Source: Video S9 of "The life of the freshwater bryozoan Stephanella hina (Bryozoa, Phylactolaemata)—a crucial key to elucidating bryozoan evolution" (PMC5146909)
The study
The authors collected colonies of this little-studied freshwater bryozoan from ponds in Japan and filmed living animals to document colony form, behaviour and internal structures. Each individual (zooid) has a transparent body wall around a fluid-filled body cavity (coelom), in which the gut hangs. Some zooids were studied singly, separated from their colony.

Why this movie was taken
It is part of the description of coelomocytes, the cells found in the body cavity. It shows one solitary, live, unstained zooid in a single transmitted-light view, with no fluorescent marker; colours are natural. The methods give a Nikon J1 camera on a Nikon SMZ 1500 microscope. No clock, scale bar, frame interval or labels are given; the file has 1276 frames. Whether the zooid's outer jelly-like coat (ectocyst) was removed is not stated.

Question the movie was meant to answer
What do the coelomocytes look like in the living animal, and how, if at all, do their positions change over time?

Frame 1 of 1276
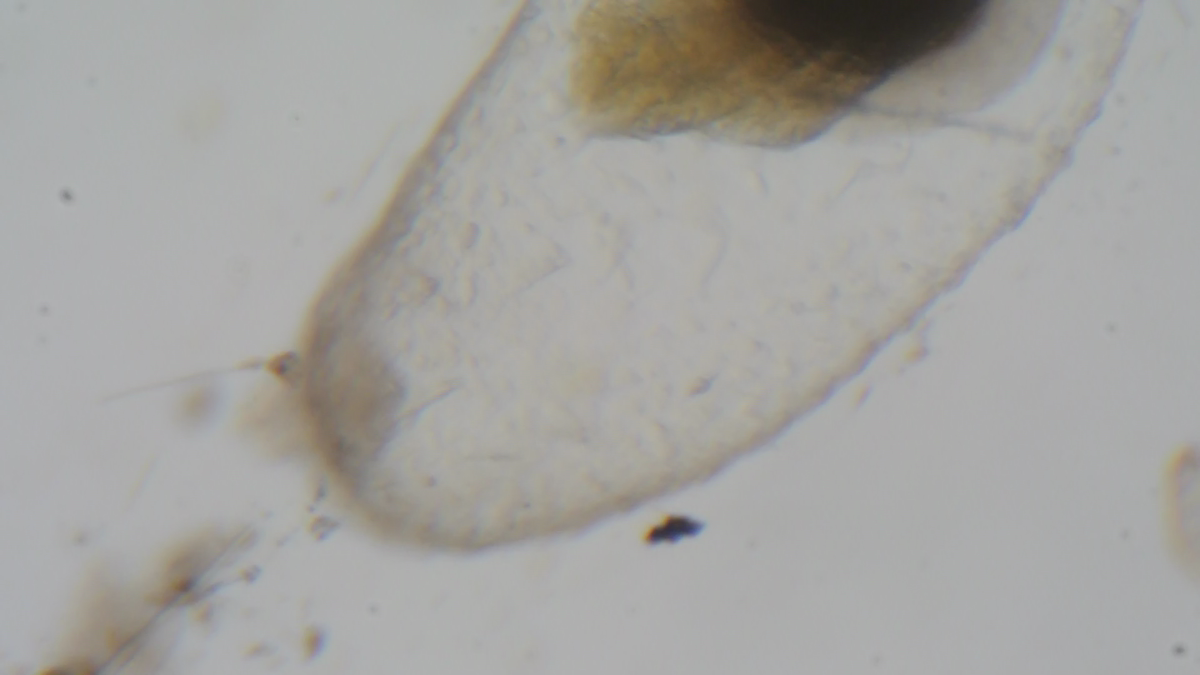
The coelomocytes under study live in the fluid-filled coelom of this solitary *Stephanella* zooid, between its transparent body wall and its gut. The yellowish lobe hanging into the cavity is probably the caecum, the blind end of the stomach. The dark, rounded mass behind it has a broad pale rim, like the floatoblasts (dormant buds) that this species forms on its funiculus, the cord running from the caecum to the basal wall (PMC7654017); dense gut contents are also possible. A fine, straight strand runs from the gut toward the body wall and fades just inside it; it could be the funiculus or a retractor muscle fibre. In phylactolaemates generally, bundles of cilia on the peritoneum circulate the coelomic fluid and its coelomocytes (PMC7317743). The fluid also serves as hydrostatic skeleton, since there is no heart or blood vessels.

The movie asks whether the coelomocytes stay put, drift with this fluid, or move themselves. The zooid looks distended and intact, its wall smoothly rounded at the closed end. Faint specks and slender, straight or curved shapes are scattered across the cavity, with one more distinct body in the open fluid below the gut. Some are probably coelomocytes, but others may be wall cells or muscle fibres seen through the wall. The denser patch at the closed end, with material adhering outside it, is probably the thickened, glandular basal pad by which a zooid attaches (PMC7654017). One frame cannot show movement.

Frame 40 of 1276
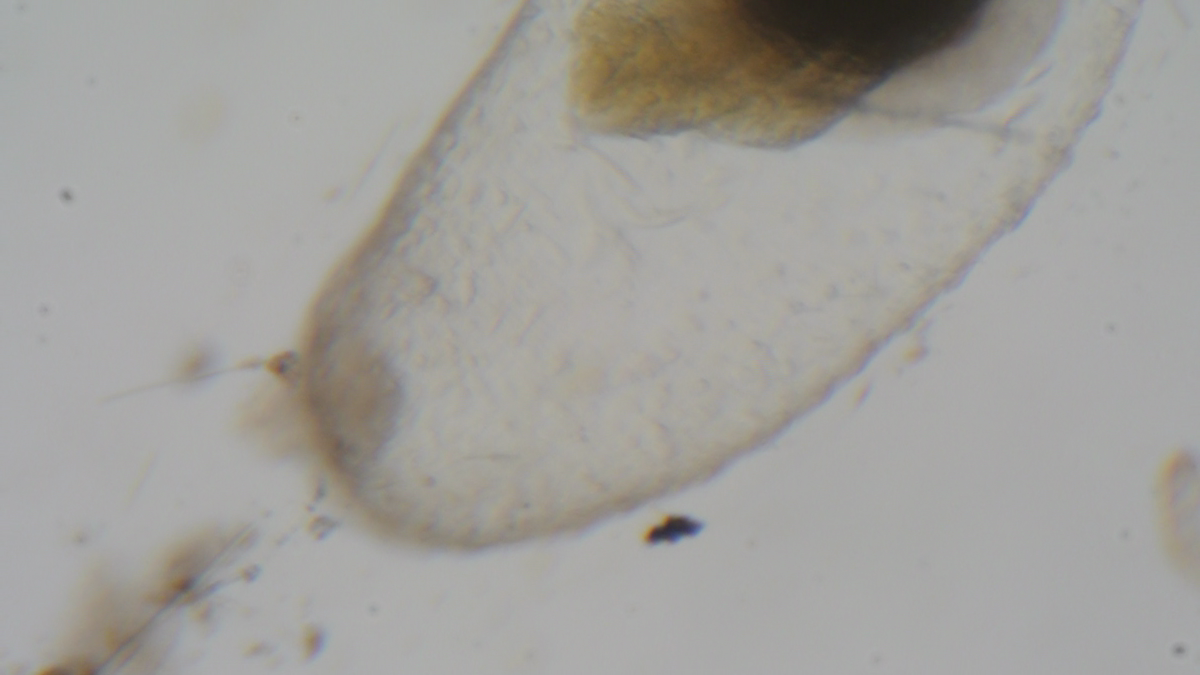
The coelomic fluid is carrying loose bodies through the cavity while the zooid itself holds nearly still. The gut, its strand and the body wall keep their positions, so neither a wall contraction nor gut movement visible here explains the transport. Cilia on the peritoneum are the likely driver, although they are not resolved; self-propulsion of the bodies is not excluded.

Two populations now separate. Many small specks beside the wall, and a short line near the closed end, stay in place, as expected of wall cells, muscle fibres or attached coelomocytes. In the open fluid, the needle-like body beside the dense patch slides quickly out toward the middle of the cavity, and the distinct body below the gut also leaves its place. Thin, curved filaments beneath the gut drift more slowly toward the patch side, changing outline as they go. The two drifts run in opposite directions, a first hint of circulation. The filaments may be elongated coelomocytes, but sperm or other free bodies could look similar, and a curved shape may also change outline simply by turning or leaving focus. The dense patch is unchanged, so it is fixed tissue rather than drifting cells.

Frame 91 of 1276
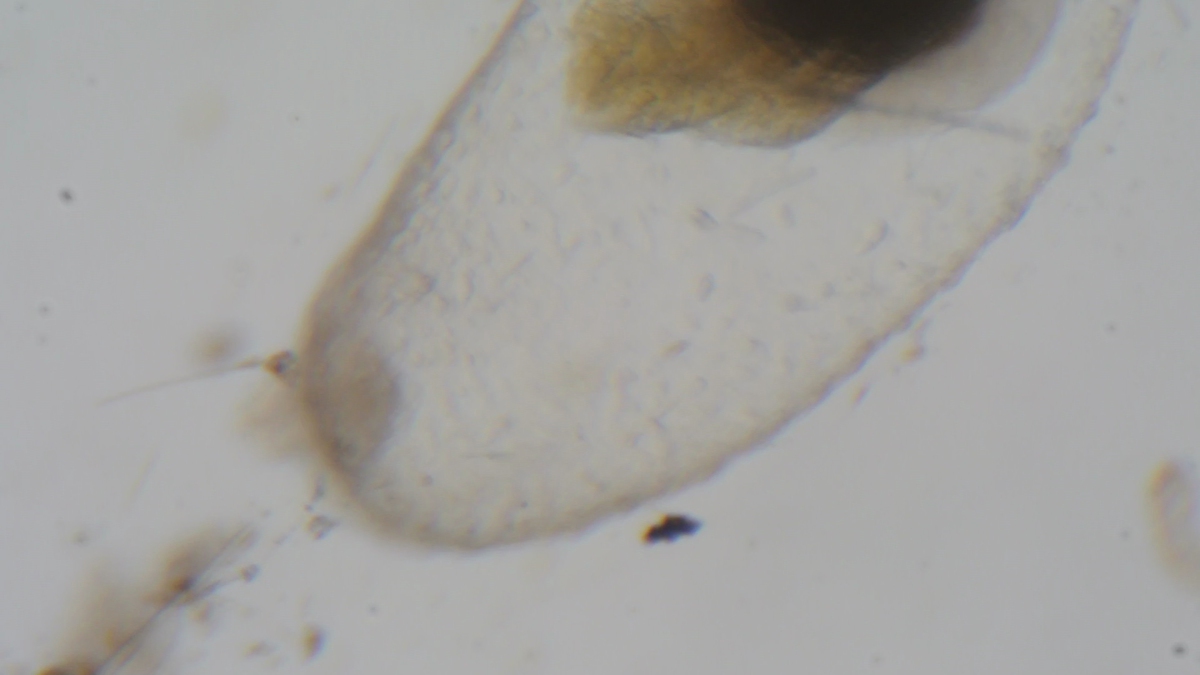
The coelomic fluid is circulating in two opposing streams. One long, faint filament, possibly a chain or cluster, rises from nearer the closed end through the open cavity to just below the gut. Meanwhile, paired slender bodies on the side toward the dense patch travel the opposite way, from beneath the gut toward the closed end. Opposing streams suggest a loop of flow, which ciliated peritoneum could drive, since wall and gut hold still. Independent swimming is less likely but not excluded.

The rising filament goes from a nearly straight line to a branched, then V-shaped outline, advancing more slowly as it nears the gut. It may be tumbling or bending in sheared fluid; active shape change or two overlapping bodies would look similar. If these are coelomocytes, some are long and thin, and others are probably the short spindles now drifting in the open cavity. Specks beside the opposite wall keep their places, consistent with attachment.

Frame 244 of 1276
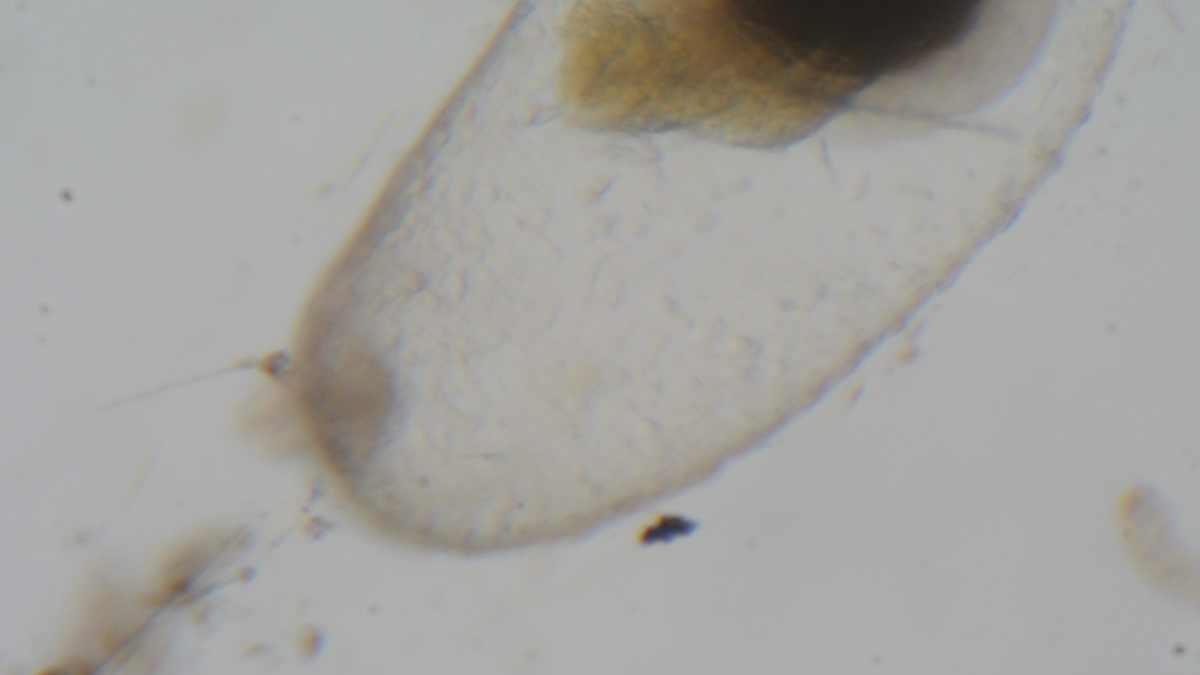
The coelomic circulation persists, and its missing leg is now visible. Fluid crosses beneath the gut toward the patch-side wall, then turns down it toward the closed end, linking the opposing streams described earlier. One long, thin body, probably an elongated coelomocyte, creeps along under the gut, rounds the turn and speeds up alongside the wall. It tilts into line with its path as it nears the dense patch, then is lost from view. A shorter body follows the slow stretch beneath the gut, and further filaments lie there now.

Slow passage at the turn and faster transport near the wall fit a current driven by peritoneal cilia, with the filament turning passively in shear; steering or bending of its own is not excluded. The fine mesh of bodies along that same wall keeps its pattern while the filament passes, so these are probably anchored cells, either attached coelomocytes or lining tissue. Gut and wall show no contraction that would explain the flow.

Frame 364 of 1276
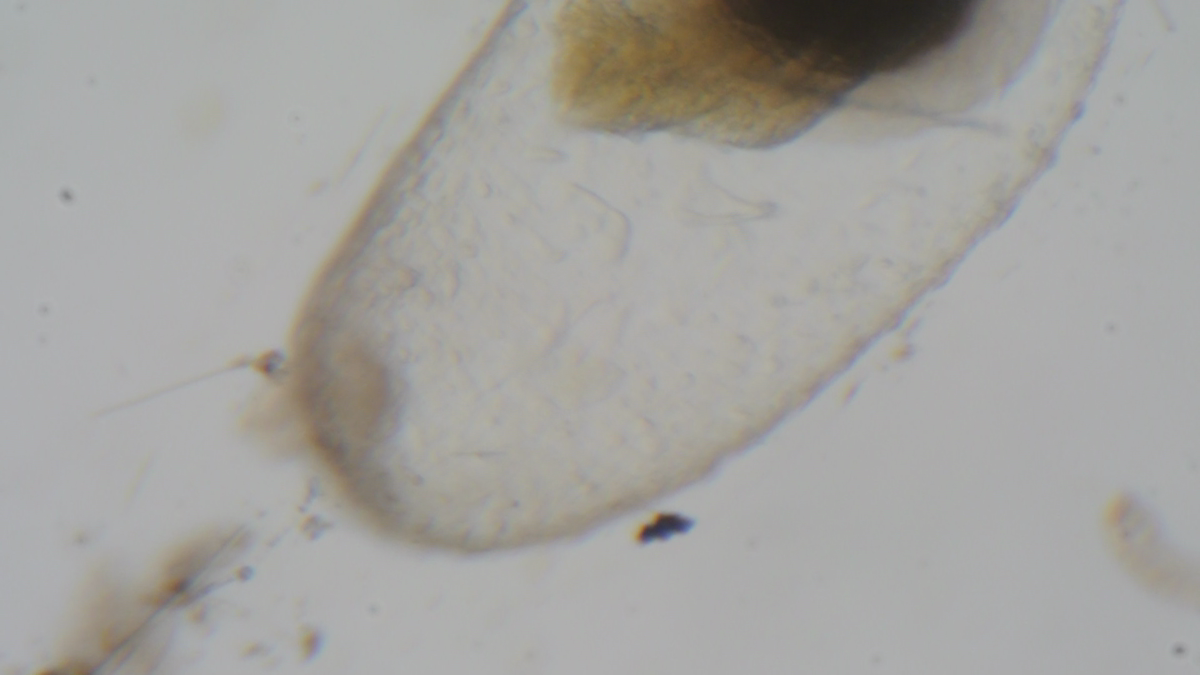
The coelomic circulation now shows its remaining turn, so the loop appears closed. Slender bodies emerge beside the dense patch, turn away from the wall and climb quickly through the middle of the cavity toward the gut. Fluid coming down the patch-side wall therefore probably feeds this central rising stream.

Two long, thin bodies, probably elongated coelomocytes, ride the stream. Both slow beneath the gut. The leading one swings crosswise and shows two parallel edges with a closed trailing end, but it stays about as long as it was when upright. It has therefore not folded in half; a flat ribbon rolling its face into view, or two strands joined at one end, fits better. Its brief V-shaped outline could be the two strands parting, or a second body crossing. The other body really does bend, into a hook. It bends where flow slows and turns, so the leading end is held back while the rear is still pushed forward; passive buckling would explain this, but active bending is not excluded.

The wall-side mesh and the short line near the closed end still hold position beside this traffic, strengthening the case that they are anchored. The body wall and gut show no pumping, leaving peritoneal cilia the likeliest driver.

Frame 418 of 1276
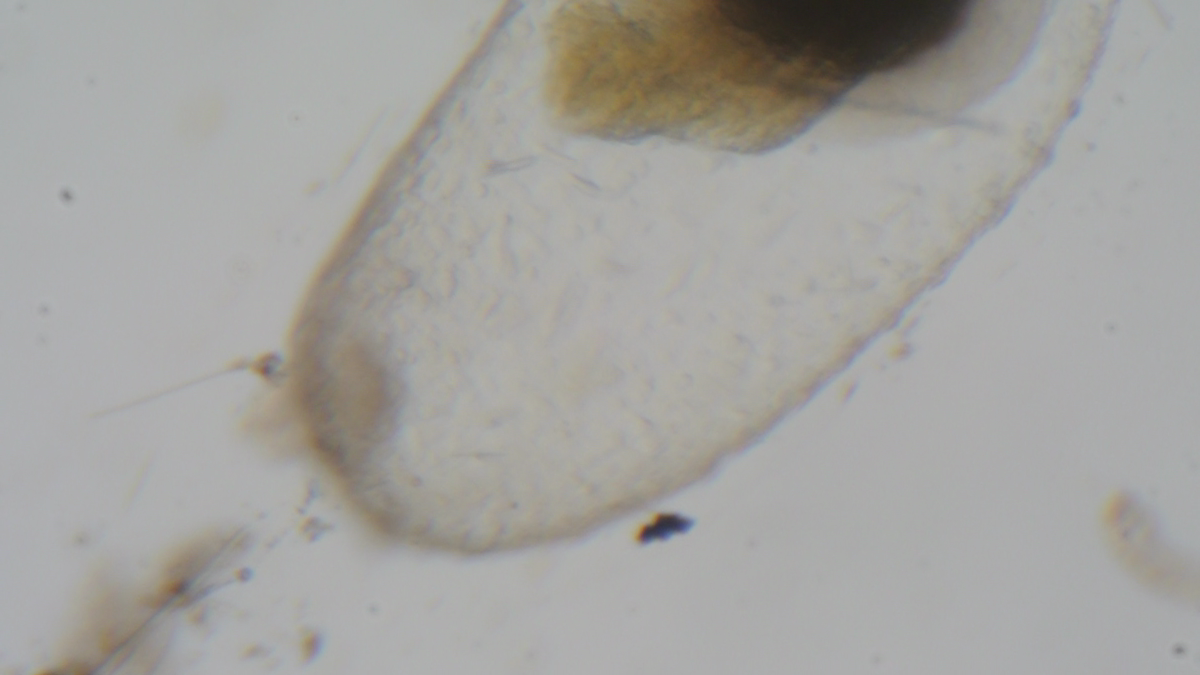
The coelomic circulation keeps turning over its cargo, delivering new slender bodies to the slow zone beneath the gut. The double-edged body has left that zone, passing down the patch side without changing length. Two short rods cross behind it toward the patch-side wall. Two longer filaments, probably elongated coelomocytes, then climb steeply on the patch side of the cavity, tip over below the gut and now lie there as short, slanted dark marks, one after a brief hook. They look shorter, probably because they tilt out of the focal plane. Different bodies slowing and tipping at the same place favours transport by a steady current over independent steering.

Another slender body slides up the wall opposite the dense patch and reaches the wall end of the gut strand, where it is briefly hooked before being lost. The rising flow is therefore broader than the central path, and contact or shear at the strand may bend what it carries.

The opposite wall, strand and gut nod together slightly toward the closed end and back, once and slowly. This movement of the whole zooid is too small and too isolated to pump the stream. The wall-side specks and short line stay anchored.

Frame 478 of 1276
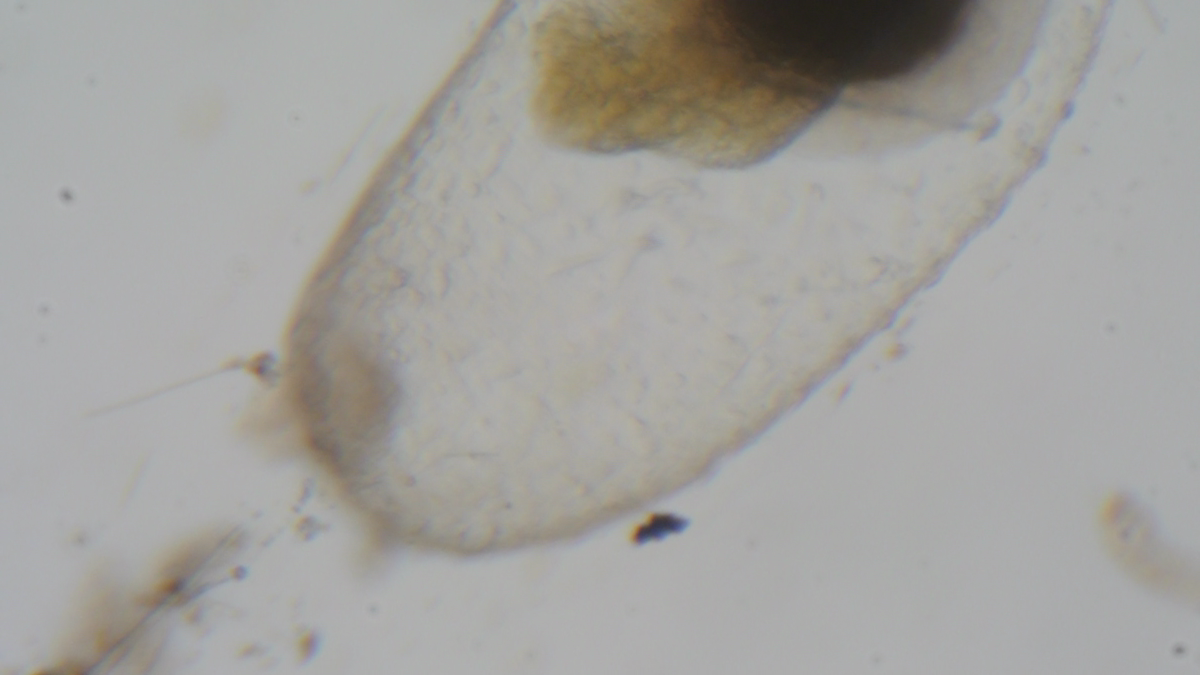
The coelomic circulation again carries cells up the wall opposite the dense patch. A slender pair, probably elongated coelomocytes, slides quickly along that wall from the closed end toward the gut strand, aligned with its path. A body then appears at the strand's wall end, hooks and becomes a compact knob. It is probably one of the pair, repeating the earlier hooking there. The strand may be snagging or folding it, though rounding up or turning end-on would look similar.

Beneath the gut, several other slender bodies creep toward the patch-side wall, repeating the slow crossing. The shared direction again favours passive transport, with fast flow close to the wall as ciliated peritoneum would produce.

The whole trunk leans slightly toward the patch side and then stays there, wall and strand moving together. The gut moves further than this, its lobe advancing deeper into the cavity and toward the patch side, with the dark mass behind it following inward. Muscle in the gut wall, or the lean itself, could shift it. The advance is slow and one-way and has no rhythm to match the continuing stream.

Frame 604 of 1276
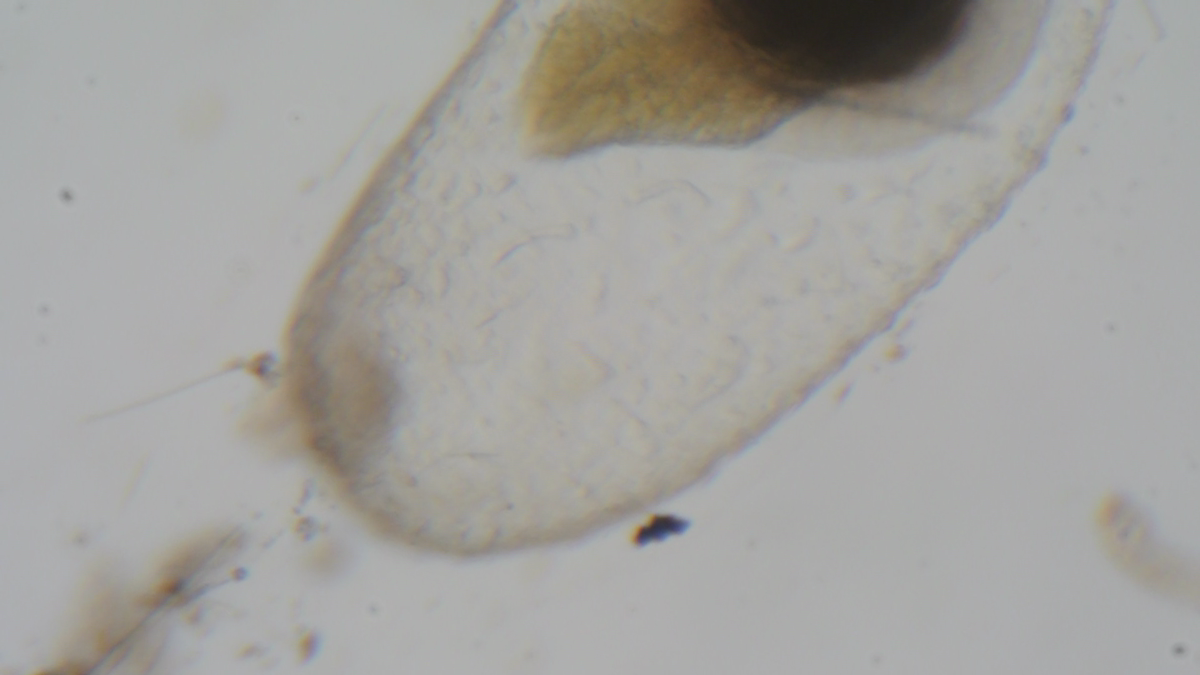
The coelomic current turns its longest passengers crosswise where the central rising stream bends beneath the gut. A filament, probably an elongated coelomocyte, arrives upright and then tilted, its leading end nearest the gut. It swings level as a pair of parallel lines, joined at the trailing end and free at the leading end, and creeps toward the patch-side wall. The paired stage is nearly as long as the filament was on its way up, so it is not a hairpin made by folding in half. A ribbon-like body rolling its flat side into view, or two strands joined at one end, fits better.

A second filament climbs upright behind it, tilts in the same place and genuinely bends into an arch, also with a doubled edge, as the first moves on and tips downward. Bending where flow slows and turns fits passive buckling, although active bending is not ruled out.

The stomach lobe has lost its strand-side bulge and drawn out a point on the patch side, probably through contraction of its wall muscle, so its advance became a change of shape. It then nearly holds its form while transport continues, so it is unlikely to be the pump. The knob has gone from the strand, consistent with a snagged body released.

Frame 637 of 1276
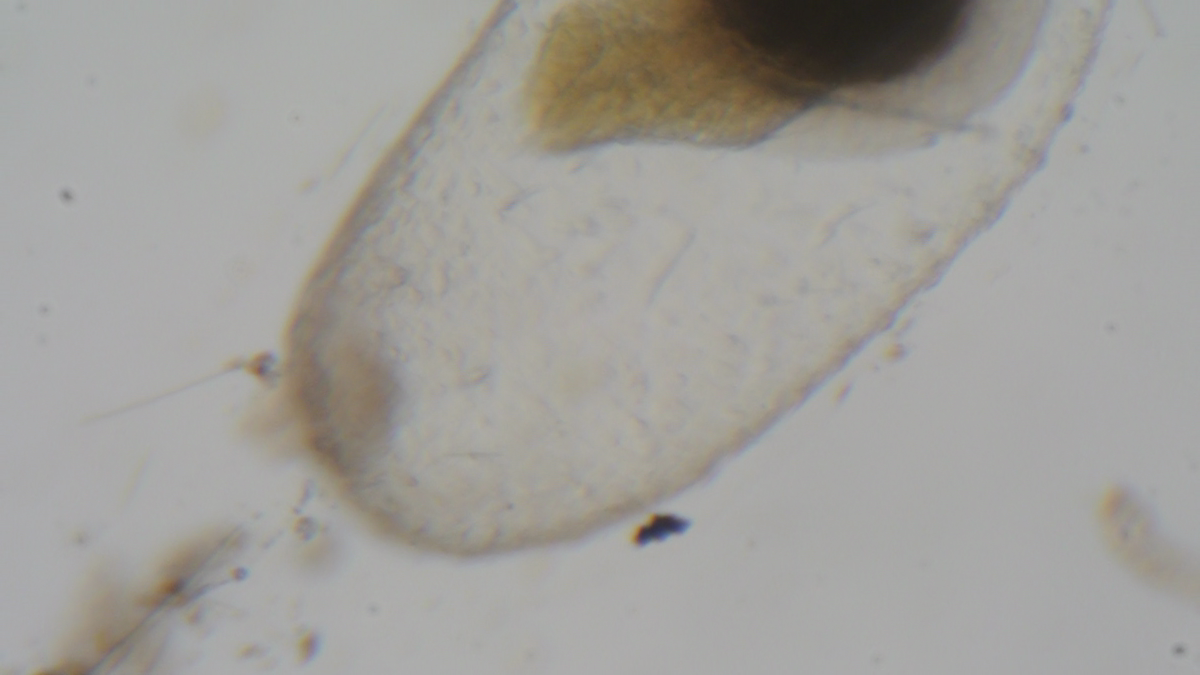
The coelomic current both bends its long passengers and lets them straighten again. The filament arched beneath the gut, probably an elongated coelomocyte, creeps toward the patch-side wall, opens into a nearly straight, slanted line and passes down along that side. Flow that speeds up after the slow turn would pull it taut, and its own springiness could help; active straightening or rotation out of view would look similar. The arch is therefore temporary, which supports passive deformation.

Meanwhile a slender pair of lines emerges near the dense patch and sweeps obliquely into the central stream, where it becomes the long, tilted filament now below the gut. One body thus changes from a paired to a single line while keeping its length, as a turning ribbon or two closely joined strands would. It is probably the double-edged body that has just descended the patch side, since its path and timing fit, so these bodies may go round repeatedly; the stretch beside the patch leaves some doubt. Another slender body rises along the opposite wall, again showing a broad upward stream.

The stomach lobe barely changes form and the short line near the closed end stays anchored while this traffic passes.

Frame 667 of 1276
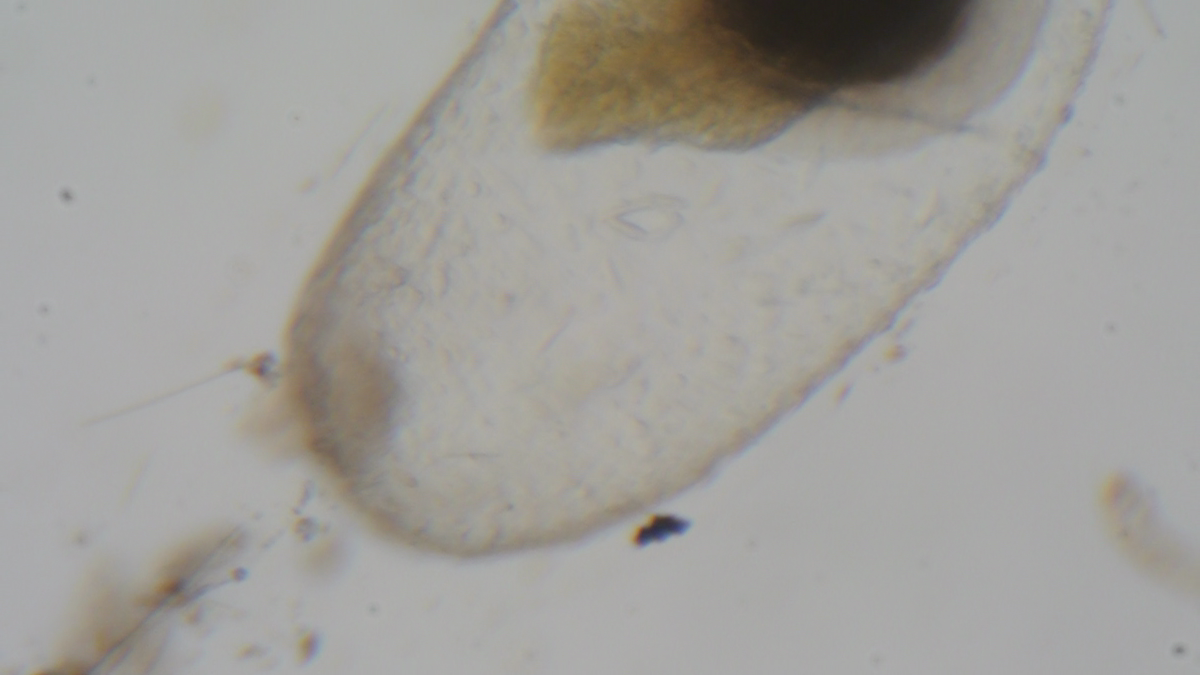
The coelomic current carries the long filament, probably an elongated coelomocyte, right up to the stomach margin and turns it there. It rises upright, shrinks to a short, thick mark at the lobe's edge, then reappears crosswise as a short, double-edged arch. It lengthens again to nearly its upright length as it creeps toward the patch-side wall, still showing both edges. The short stage is therefore better explained by tilting and curving against the stomach than by a hairpin fold. Light contact with the stomach wall could help to turn it.

A second slender body climbs the central stream behind it, tilts, slows and bends into a hook. The two converge below the gut, one above the other, and together make the closed, eye-shaped outline seen there now. This is an overlap of two passing bodies, so no new cell shape need be assumed.

A small body also appears briefly at the strand's wall end, and a slender one later creeps from that side below the gut. They may be the same body, released from the strand, though the link is uncertain. The stomach barely reshapes during this traffic.

